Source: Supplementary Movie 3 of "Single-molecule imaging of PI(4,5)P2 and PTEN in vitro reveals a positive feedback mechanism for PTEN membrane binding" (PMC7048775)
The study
The authors built a cell-free single-molecule imaging assay on artificial planar lipid bilayers of controlled composition, and used it with live Dictyostelium imaging to study how the lipid phosphatase PTEN interacts with membranes containing the lipid PI(4,5)P2.

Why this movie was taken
It compares wild-type PTEN with two mutants on the same kind of membrane. No cells are filmed. PTEN-Halo proteins, purified from Dictyostelium discoideum and labelled with the red dye TMR, were added to the buffer over DOPC bilayers containing 10 mol% PI(4,5)P2. Left: wild type (WT). Centre: R47A (arginine 47 changed to alanine). Right: N4 (K11, K13, R14 and R15 changed to alanine). TIRF microscopy, which excites only a thin layer at the glass surface; shown in greyscale, where a bright spot is a labelled PTEN molecule at the bilayer. One frame every 16.5 ms, about 5 s in all (printed clock 0.02 to 5.00 s). Scale bar 10 µm in each panel.

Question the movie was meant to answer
Do these basic residues of PTEN matter for how single molecules bind to and move on a PI(4,5)P2-containing membrane, and if so how?

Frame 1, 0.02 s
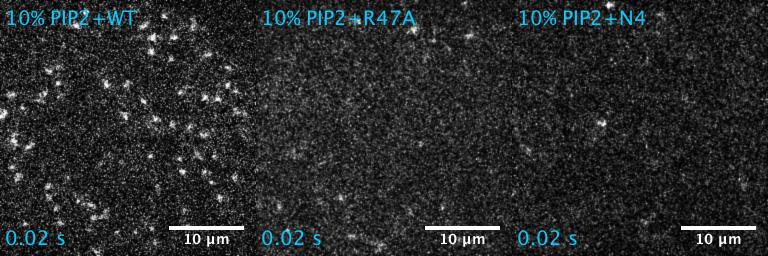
PTEN is a lipid phosphatase that removes the 3-phosphate from PI(3,4,5)P3, making PI(4,5)P2 and opposing PI3-kinase. It is a peripheral protein, so it must land on the membrane from solution, and it stays only as long as its contacts with the lipids hold. In other work, its N-terminal basic stretch has been described as a PI(4,5)P2-binding motif that cooperates with the phosphatase and C2 domains. N4 removes four positive charges from that stretch, while R47A removes one in the phosphatase domain. With no cell, cytoskeleton or other proteins present, the movie tests what these residues contribute to docking, dwell time and lateral diffusion on a fluid DOPC bilayer with 10% PI(4,5)P2.

Wild-type PTEN already occupies the bilayer, with several dozen separate, scattered molecules. Far fewer R47A molecules stand out, mostly faint, and N4 shows only one or two clear ones. This fits weaker membrane association in both mutants, but one frame cannot separate rarer landing from shorter stays, and faster diffusion could smear molecules into the background during the exposure. Unequal protein concentration, labelling or display contrast could also contribute. Following individual molecules from frame to frame should help distinguish these.

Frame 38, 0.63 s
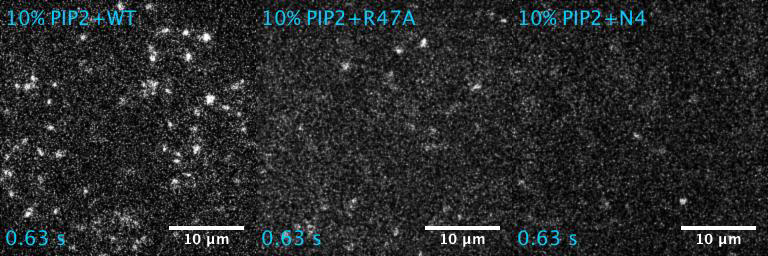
Wild-type PTEN holds a roughly steady population on the bilayer while its individual molecules keep rearranging. Several dozen are bound at every moment, yet their pattern changes within about 0.1 s, so few are fixed in place. That is expected of a peripheral protein riding on fluid lipids, though landing, release and dye blinking or bleaching must also contribute. Neighbours lie close enough that most molecules cannot be matched reliably across these gaps, so dwell time is still unmeasured.

R47A and N4 keep landing, but only a few molecules are distinct at once, at changing positions, and many are faint or smeared. The shortage therefore persists, rather than being a chance low count in the first frame. One or two N4 molecules may last about 0.2 s while drifting, so N4 is probably not unable to dock. The smears suggest fast lateral movement, perhaps because fewer basic contacts hold each protein to PI(4,5)P2, but low signal could look similar.

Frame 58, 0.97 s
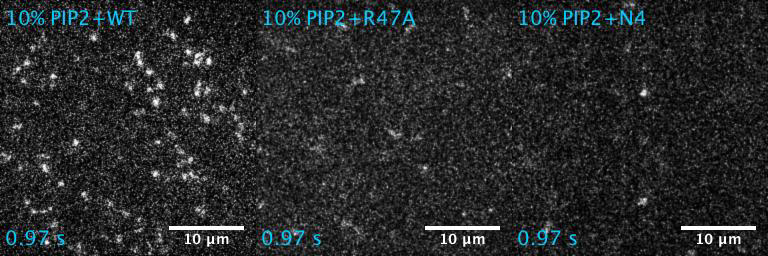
Wild-type PTEN keeps its binding population up, with dozens of molecules present throughout and slightly more, by about a tenth, than in the first 0.6 s. Landing therefore roughly balances loss while the bound molecules diffuse. Some wild-type molecules also look elongated or fragmented, probably because they move within one exposure, so the smears I noted earlier in the mutants do not by themselves show that the mutants diffuse faster.

N4 gives the most informative sequence. One bright molecule is visible in practically every frame from about 0.72 to 0.97 s, wandering several micrometres in irregular steps of about 0.7 µm per frame; a second can be followed for shorter stretches. That near-continuity makes a relay of successive landings unlikely, so N4 can stay docked for at least 0.25 s and glide quickly, probably through remaining contacts elsewhere in the protein. One persistent molecule does not reveal the typical stay, and N4's scarcity could reflect rarer landing, earlier release or both. R47A stays sparse; one distinct molecule near 0.80 s is faint or lost by 0.85 s, so its dwell time remains unclear.

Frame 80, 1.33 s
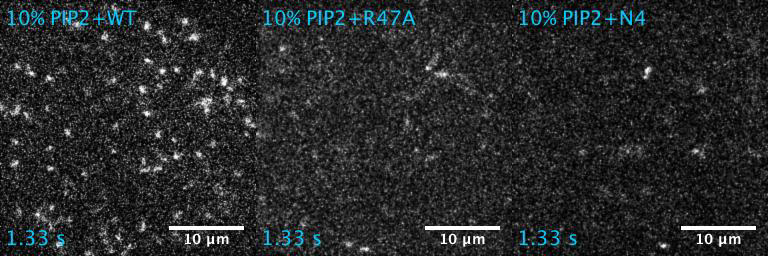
N4 PTEN can evidently stay docked well beyond 0.25 s. The bright molecule visible since about 0.72 s can be tentatively followed through practically every frame to 1.33 s, wandering back and forth, although a neighbour meets it near 1.0 and 1.2 s and could have swapped identity. A second lasts to about 1.15 s, then becomes too faint to follow by 1.22 s, through release, bleaching or smearing. If these are continuous single molecules, losing four N-terminal charges does not prevent sustained docking. They are the easiest molecules to follow, however, so they say little about the typical dwell time or the landing rate.

R47A also holds on here: one molecule is visible in every frame from 0.97 to 1.33 s, moving about 0.5 µm per frame, so losing arginine 47 does not make every encounter fleeting. Most other R47A molecules are brief or faint, and a branched trail several micrometres long appears at 1.33 s. That trail is probably too long for one bound molecule in a single exposure, so overlapping molecules or loose hopping are possible. Wild type holds its dozens of molecules and also forms arcs near 1.22 s, so smearing is still not mutant-specific.

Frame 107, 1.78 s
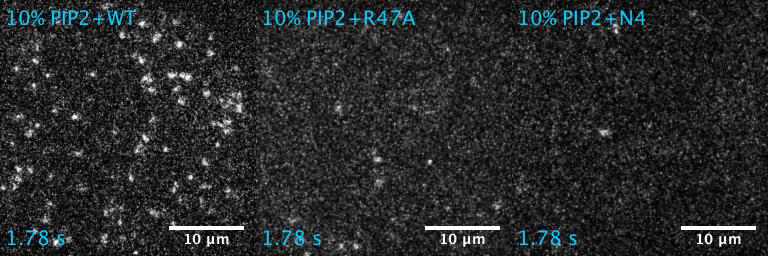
N4 PTEN gives further support for long docking: the same bright molecule can be tentatively followed through nearly every frame from 1.33 to 1.78 s, travelling about 10 µm overall in irregular steps, though it smears in places. If it is one molecule since about 0.72 s, its remaining contacts have held it for about 1 s while letting it diffuse very quickly on the fluid bilayer. Other N4 molecules are harder to link, and one bright near 1.55 s has no clear counterpart by 1.78 s. A single favoured molecule cannot show whether N4 is scarce because it lands rarely or because most copies leave early.

R47A offers an even cleaner track: the molecule I followed before is visible in every frame from 1.33 to 1.78 s, about 0.8 s in all, and stays within a few micrometres with steps near 0.5 µm per frame. Around it, several R47A molecules stand out at 1.42–1.48 s and hardly any at 1.72 s, which suggests brief or loosely held binding for most copies, although fast, dim molecules would also be missed.

Wild type keeps its dozens of rearranging molecules. Their close groups change shape and separate, so they probably reflect chance encounters, not stable clusters.

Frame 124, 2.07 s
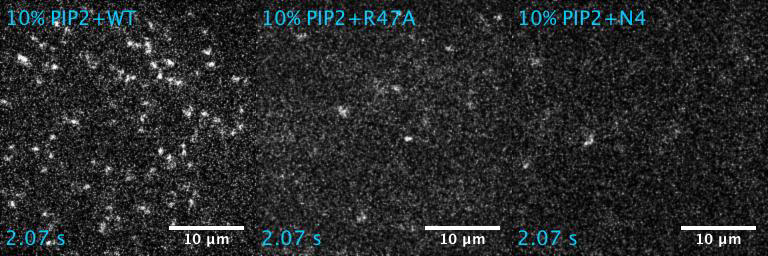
R47A PTEN stays docked and glides in plain view. A molecule is visible in every frame to 1.83 s, and one lies about 2 µm away in the next frame and is then visible in every frame to 2.07 s, moving about 0.5 µm per frame. If that one larger jump is the same molecule, it has been bound since about 0.97 s, or 1.1 s in all. Most other R47A molecules remain dim and hard to link, so this one may be unusual.

N4's central molecule can be followed throughout from 1.78 to 2.07 s. It moves about 2.7 µm around 1.83–1.88 s, then mostly by 1 µm or less, the uneven steps expected of random diffusion, and has probably been docked since about 0.72 s. A second N4 molecule stands out at 1.83 s, looks stretched at 1.97 s, and has no clear counterpart by 2.02 s, so release, bleaching or smearing ended its track. Both mutants thus have one long-lived molecule among many brief ones, which need not mean that landing is impaired.

Wild type keeps its dozens; a row near 2.02 s disperses by 2.07 s, consistent with chance alignment.

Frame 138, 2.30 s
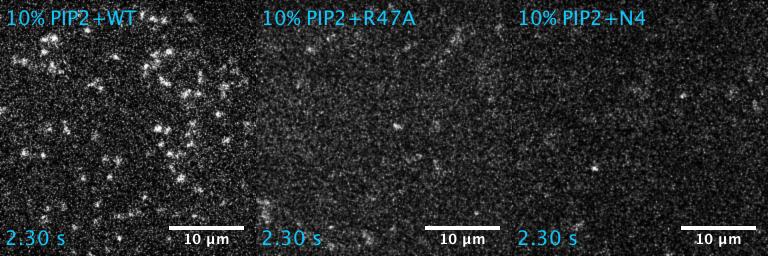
R47A and N4 PTEN both continue sustained docking, so weak occupancy does not mean every encounter is brief. The long-lived R47A molecule is visible in every frame from 2.07 to 2.30 s. Its steps shrink from about 1.2 µm to 0.3 µm between sampled times, and its net shift is only about 2 µm. R47A also shows a diffuse streak several micrometres long at 2.30 s, probably fast or overlapping molecules, so this steady glide is not typical of it.

N4's central molecule remains traceable, extending its possible stay to about 1.6 s since 0.72 s. It wanders further than the R47A molecule, with steps mostly 0.8–2.5 µm between sampled times, perhaps because fewer lipid contacts leave less drag; one molecule of each cannot establish that. A second N4 molecule lies about 3 µm away at 2.22 s and is lost by 2.30 s, so a swap of identity is possible.

Wild type keeps its dozens, leaving scarcity the clearest mutant defect.

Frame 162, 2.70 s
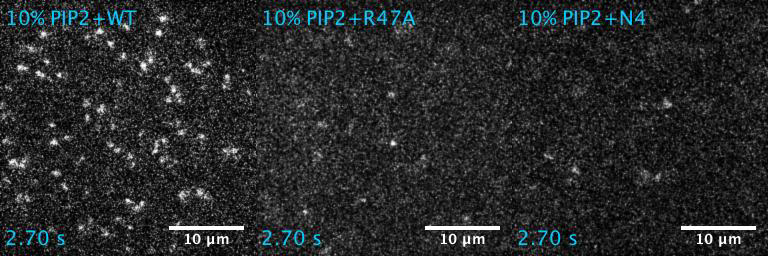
R47A PTEN's long-lived molecule remains docked, visible in essentially every frame from 2.30 to 2.70 s, about 1.7 s after it could first be followed. It moves about 0.4–0.5 µm per frame and about 2 µm overall. Its slow wandering looks like ordinary diffusion, so it is probably held by more lipid contacts than its neighbours, perhaps as a pair, and is not stuck to a defect. Those neighbours are mostly faint, smeared and unmatchable, so my comparison of this molecule with N4 is weak evidence about drag. Neighbouring signal at 2.43 and 2.57 s makes an identity swap possible.

N4's central molecule is still bright at 2.33 s and gone in the next frame, ending that long track in one step, by release or bleaching. Another N4 molecule lasts to about 2.48 s. Almost none stand out at 2.57–2.63 s, then a few appear by 2.70 s. Such an empty moment shows how few N4 molecules are held at once, but fast, dim ones would be missed, so it does not measure landing.

Wild type keeps its dozens; a tight group at 2.57 s loosens by 2.63 s, again resembling a chance encounter.

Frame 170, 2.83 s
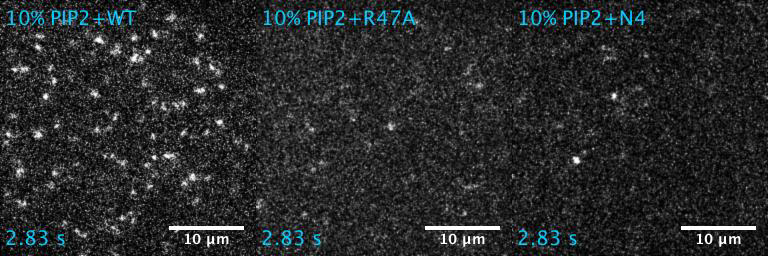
N4 PTEN now shows how fast gliding can hide a docked molecule. One molecule can be tentatively followed at every sampled moment from 2.70 to 2.83 s, with steps of about 2 µm or less. It looks compact and bright at 2.72, 2.77 and 2.83 s, faint or spread at 2.75 and 2.78 s, and streaked at 2.82 s. Uneven diffusion within single exposures probably spreads its light, although dye flicker could contribute. Molecules that appear after a near-empty moment therefore need not be new landings, and counts of bright molecules probably underestimate mutant binding.

The slow R47A molecule remains, moving about 2 µm overall but very faint at 2.77 and 2.82 s. If continuous, it has stayed about 1.9 s. Another R47A molecule, clear at 2.75–2.77 s, is lost by 2.82 s.

Wild type keeps its dozens of molecules despite similar smearing, so smearing alone is unlikely to explain the mutants' scarcity.

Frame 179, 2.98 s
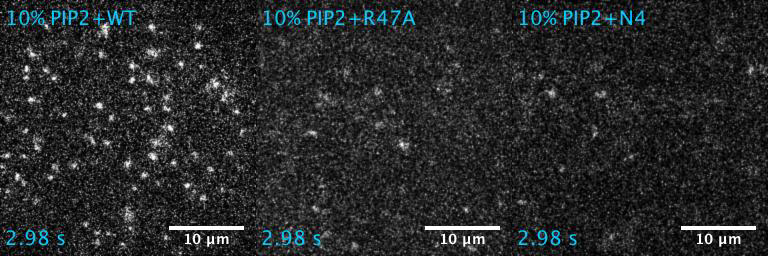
Wild-type PTEN now gives a usable track: one molecule can be tentatively followed at every sampled moment from 2.83 to 2.98 s. It leaves a tight group, moves about 0.6 µm or less between sampled times and shifts about 1 µm overall. Strong lipid contacts could hold and slow it, but tracking selects slow molecules. A nearby pair separates from about 1.2 to 2.3 µm during 2.93–2.98 s, again suggesting a chance encounter.

The slow R47A molecule stays within about 1 µm until 2.95 s, extending its possible stay to about 2 s; by 2.98 s a brighter neighbour makes its identity uncertain. A stay that long under the same light also shows that a dye need not bleach quickly here. Two N4 molecules can also be followed to 2.95 s, one with steps mostly below 1 µm, the other moving nearly 3 µm between sampled times around 2.90 s. After that their candidates are dim and 2–4 µm away. All three proteins can therefore show slow docked phases, so speed needs population statistics, while scarcity still separates the mutants from wild type.

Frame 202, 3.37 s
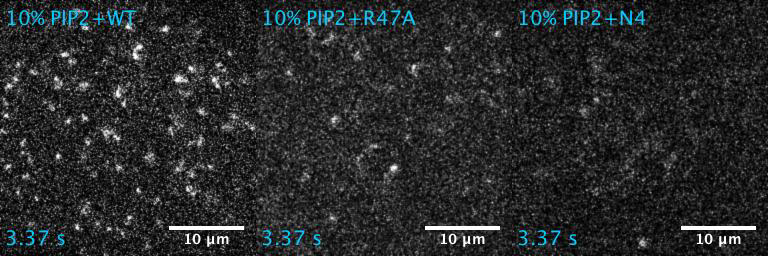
N4 PTEN is the sparser of the two mutants, perhaps because losing four charges from the N-terminal stretch weakens docking more than losing arginine 47. Almost no N4 molecule stands out at 3.12 s and one clear molecule appears at 3.18 s; over the interval about five N4 and thirteen R47A molecules rise clearly above background at once. R47A has outnumbered N4 throughout so far, but unequal protein concentration or labelling could also produce that.

The slow R47A molecule, or the neighbour that meets it at 2.98–3.03 s, is visible in nearly every later frame to 3.37 s, again in steps of about 0.5 µm. If it is the same molecule, its stay now exceeds 2 s. Most other R47A molecules remain brief. N4 forms a diffuse patch 2–3 µm wide at 3.23 s, probably from fast or overlapping molecules, so some docked protein may still go uncounted.

Wild type keeps its dozens; a loose group at 3.12 s has rearranged by 3.18 s, again favouring chance encounters over stable clustering.

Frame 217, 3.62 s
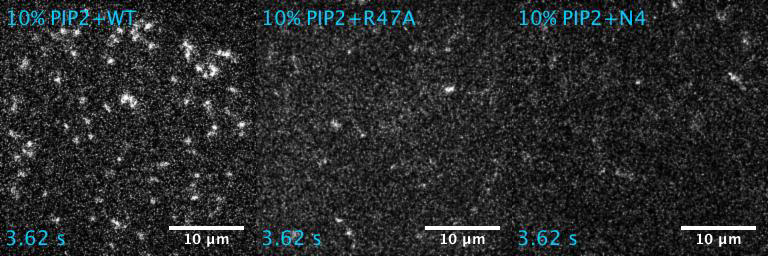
Both mutants of PTEN are again caught docked and gliding, but R47A still holds more molecules. About fourteen R47A molecules stand clearly above background at once in this interval, against about five for N4. One N4 molecule can be tentatively followed from 3.45 to 3.58 s in steps of about 1.5–3 µm between sampled times, then has no clear counterpart at 3.62 s. Another near the edge of the field shifts about 2 µm during 3.45–3.48 s and is gone by 3.53 s, perhaps having left the field. The long-lived R47A molecule continues through 3.58 s, when a close neighbour gives it a hooked shape; it is very faint at 3.60 s, and a candidate lies about 1 µm away at 3.62 s, so it is probably still bound.

Wild type keeps its dozens. Signal compact at 3.53 s becomes a streak 3–4 µm long at 3.58 s, then a compact double spot at 3.62 s. This could be rapid motion within one exposure, or neighbours briefly overlapping, so wild-type molecules are probably also capable of fast movement.

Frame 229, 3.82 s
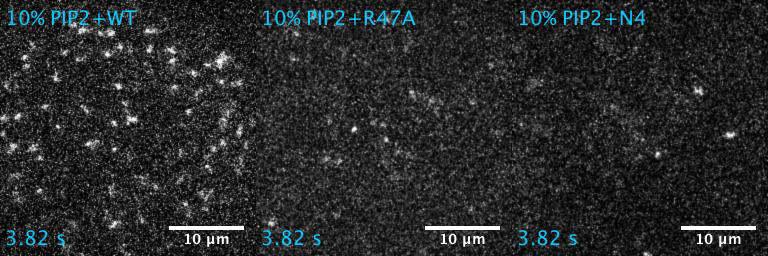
N4 PTEN docks and glides fast again, while R47A keeps its one slow molecule. One N4 molecule can be tentatively followed from 3.65 to 3.82 s in steps of about 1.5–3 µm between sampled times, turning back on itself as a diffusing protein should, until it is almost too faint to see. A second N4 molecule moves only about 1 µm or less per step from 3.75 to 3.82 s, so speed varies within this mutant too. An R47A molecule visible in every frame from 3.68 to 3.82 s, shifting about 1 µm or less between sampled times, is probably the same long-lived one. Several others nearby look crowded at 3.75–3.78 s, then fade or spread by 3.82 s. That is probably fast or overlapping molecules rather than a stable cluster.

Wild type keeps its dozens. One close group there can be tentatively followed from 3.62 to 3.82 s, drifting nearly 3 µm and changing shape. That is longer than the brief encounters I stressed earlier, so short-lived association is possible, though neighbours could swap in unnoticed.

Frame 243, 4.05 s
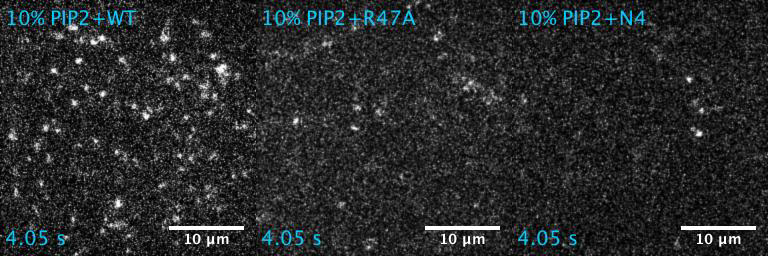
R47A PTEN's long-lived molecule remains docked. It can be followed at every sampled moment from 3.82 to 4.05 s, though faint at 3.90 s, staying within about 1 µm. It has wandered several micrometres since about 2 s, in proportion to time as free diffusion predicts, so a bilayer defect is unlikely to be pinning it; its remaining contacts probably hold it as firmly as wild type. Elsewhere R47A forms a streak about 3 µm long at 3.90 s and a faint line at 3.93 s, probably fast or overlapping molecules, so this one molecule should not stand for the mutant.

N4 loses most of its bright molecules by 3.85 s. One then moves less than 1 µm per step from 3.90 to 3.97 s, but cannot be linked securely by 4.02 s. Three are clear at 4.05 s, so sparse docking continues.

Wild type keeps its dozens. One bright group loosens at 3.93 s and tightens again in nearly the same place. Brief association or a locally favourable membrane patch is possible, but freely diffusing molecules this dense should also crowd by chance, so the grouping needs no special cause.

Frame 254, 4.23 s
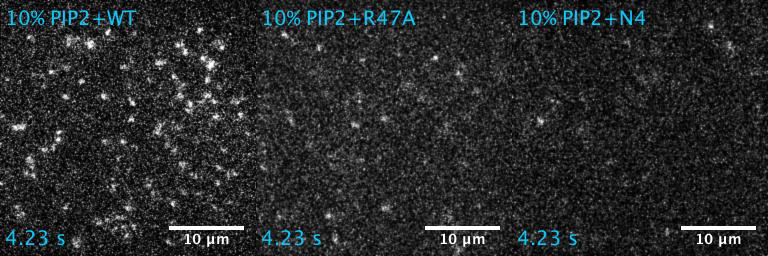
All three PTEN variants again show slow docked molecules side by side, but each mutant's comes from very few individuals. The long-lived R47A molecule can be followed from 4.05 to 4.23 s, staying within roughly 1 µm. An N4 molecule can be followed in nearly every frame from 4.08 to 4.23 s in steps of about 1 µm or less, shifting about 2 µm overall, although it is faint at 4.20 s. Another N4 molecule moves about 2 µm between 4.15 and 4.17 s, then fades and has no clear counterpart by 4.23 s, through release, bleaching or smearing. Slow movement is thus not unique to wild type, while sparse occupancy still separates both mutants.

Wild type keeps its dozens. Its bright group opens into a chain about 3–4.5 µm long by 4.08–4.17 s, then breaks into smaller, shifting groups. This argues against one rigid cluster; a locally favourable membrane patch remains possible, though chance crowding at this density would look much the same.

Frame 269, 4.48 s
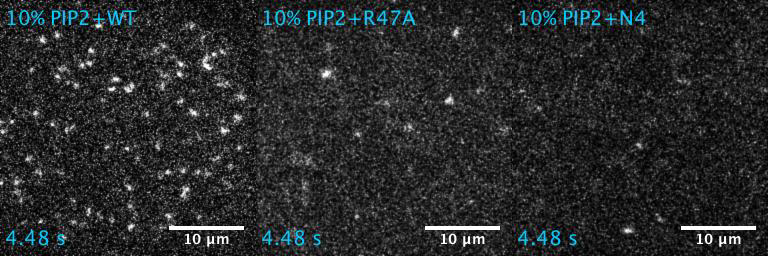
Both mutants of PTEN keep one molecule in a long, slow docked phase, so the contacts left after losing arginine 47 or the four N-terminal charges can still hold a molecule on the bilayer. One N4 molecule can be tentatively followed from 4.23 to 4.48 s, staying within about 1.5 µm before it becomes faint. If it is the one I followed from 4.08 s, it has stayed about 0.4 s. The long-lived R47A molecule likewise stays within about 1.5–2 µm throughout. Both keep stepping about 0.4 µm per frame, as wild-type molecules do, so they are diffusing and not pinned. Another N4 molecule, very bright at 4.45 s, has no clear counterpart at 4.48 s, through release, bleaching or fast movement.

Wild type keeps its dozens. Three neighbours can be tentatively followed from 4.35 to 4.48 s, mostly in steps of 1 µm or less. Two close from about 2.3 to 0.5 µm apart by unequal steps, which favours a chance encounter of separately diffusing molecules over a preformed cluster.

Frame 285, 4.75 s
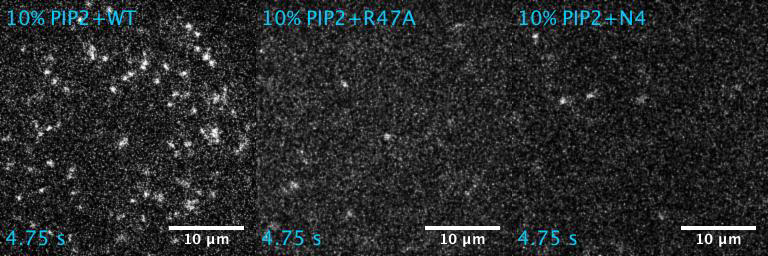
Both PTEN mutants again dock and glide slowly, and several N4 molecules do so at once, so losing the four N-terminal charges leaves enough contacts for sustained binding. One N4 molecule can be tentatively followed from 4.53 to 4.75 s in steps of about 1 µm or less, shifting about 2.5 µm overall, and may be the one followed since 4.08 s. A neighbour can be followed from 4.62 s in steps of about 1–1.5 µm. A third moves about 2.5 µm between sampled times before pausing at 4.67–4.70 s, then is almost lost.

The long-lived R47A molecule stays within about 2.5 µm from 4.53 to 4.67 s, dims for two or three frames, and a molecule is visible within about 1.5 µm of its last position by 4.72 s. Dye blinking, a smear or replacement by a neighbour would all fit. R47A still has about twice as many clear molecules as N4, roughly twelve against six, so N4 remains the sparser mutant here.

Wild type keeps its dozens. One molecule or close pair stays within about 0.5 µm from 4.62 to 4.75 s, while a nearby chain gives way to a tighter group about 2 µm wide, probably by diffusion and exchange.

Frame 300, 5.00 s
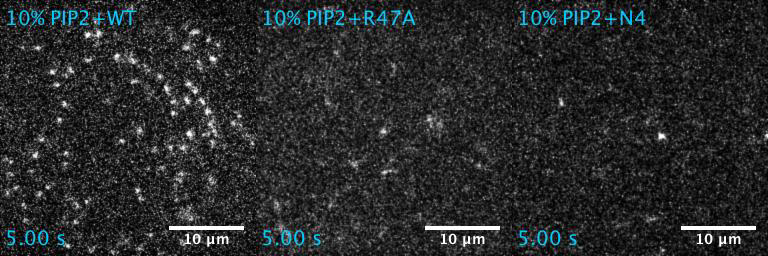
All three PTEN variants end the movie much as they began, with wild type at several dozen bound molecules, somewhat more than at the start, R47A at about ten and N4 at about four or five. One N4 molecule can be tentatively followed from 4.75 to 5.00 s, within about 2.5 µm, and another stays within about 1 µm from 4.83 to 4.95 s. A third is streaked at 4.92–4.95 s and compact by 5.00 s, as uneven diffusion would produce.

An R47A molecule stays within about 1–1.5 µm from 4.75 to 5.00 s and can be followed throughout, dimming near 4.92–4.95 s without leaving. If it is the one first followed at 0.97 s, it has been bound for about 4 s, far longer than most R47A molecules.

The wild-type group opens into a chain by 4.83 s and disperses, again favouring exchange over a stable cluster.

Overall, these basic residues probably keep PTEN longer and slower on the PI(4,5)P2 membrane without being essential for docking. Across the movie a typical wild-type molecule moves 0.3–0.4 µm per frame, a typical mutant molecule about 0.7 µm, and most mutant molecules fade from view within about 0.1 s. Separating landing from release still needs matched protein concentrations.

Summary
PTEN is a peripheral phosphatase that lands on the bilayer from solution, diffuses while its lipid contacts hold, then leaves. With no cell present, these movements depend on the protein, the lipids and any bilayer defects. Wild-type PTEN kept several dozen molecules bound, rising from about 42 to 51 clear molecules, while R47A held about 8–15 and N4 about 4–6; R47A exceeded N4 in every interval. A typical wild-type molecule moved 0.3–0.4 µm per frame (diffusion coefficient roughly 7 µm²/s), far faster than the 0.01–0.75 µm²/s reported for PTEN in Dictyostelium cells (PMC6203803). A typical mutant molecule moved about 0.7 µm, much like the labelled lipid in a companion movie. Most mutant molecules faded from view within about 0.1 s, whereas most wild-type molecules lasted several tenths of a second or more. A few mutant molecules were exceptions: one R47A molecule was tentatively followed from 0.97 to 5.00 s, and N4 molecules from 0.72 to 2.33 s and from 4.08 to 5.00 s.

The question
Yes in this movie, with an important caution. Wild type is more numerous, slower and longer-lasting than both mutants throughout, so these basic residues appear to supply contacts that hold PTEN to PI(4,5)P2 and slow it. They are not absolutely required for docking. Shorter stays could explain much of the scarcity, so rarer landing need not be invoked. Bleaching is unlikely to explain the short mutant stays, because some mutant molecules survive for seconds, but fast smearing could exaggerate them. The caution is that wild type in a companion movie, on nominally the same 10% bilayer, shows only about 12 clear molecules, most moving as fast as these mutants. Preparation, concentration or labelling can therefore matter as much as the mutation here. A buffer-only bilayer there also shows about one gliding spot at a time, so a few N4 spots may not be PTEN.

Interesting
1. Each mutant mixes many fast, brief molecules with very few slow, durable ones. The R47A molecule followed longest diffused steadily at about 4.6 µm²/s, close to wild type, so it was not pinned. It may be a firmly docked state, or PTEN paired with another molecule. Low to moderate confidence; test brightness steps and use two-colour PTEN to look for pairs.

2. Mutant molecules spread about as fast as the labelled lipid, as if held by few lipids at a time, or rebinding in hops as described for PTEN in cells (PMC4161299). Wild type may grip several PI(4,5)P2 at once. Moderate confidence in the speed difference, low in the mechanism. Measure diffusion and dwell times at matched concentrations while varying PI(4,5)P2 and salt.

3. Wild-type molecules crowded repeatedly in one region from about 3.6 to 4.8 s, then dispersed. Free diffusion at this density can crowd molecules as strongly by chance, so lipid patches or association are not needed. Low confidence either way; image a lipid dye alongside PTEN for longer.

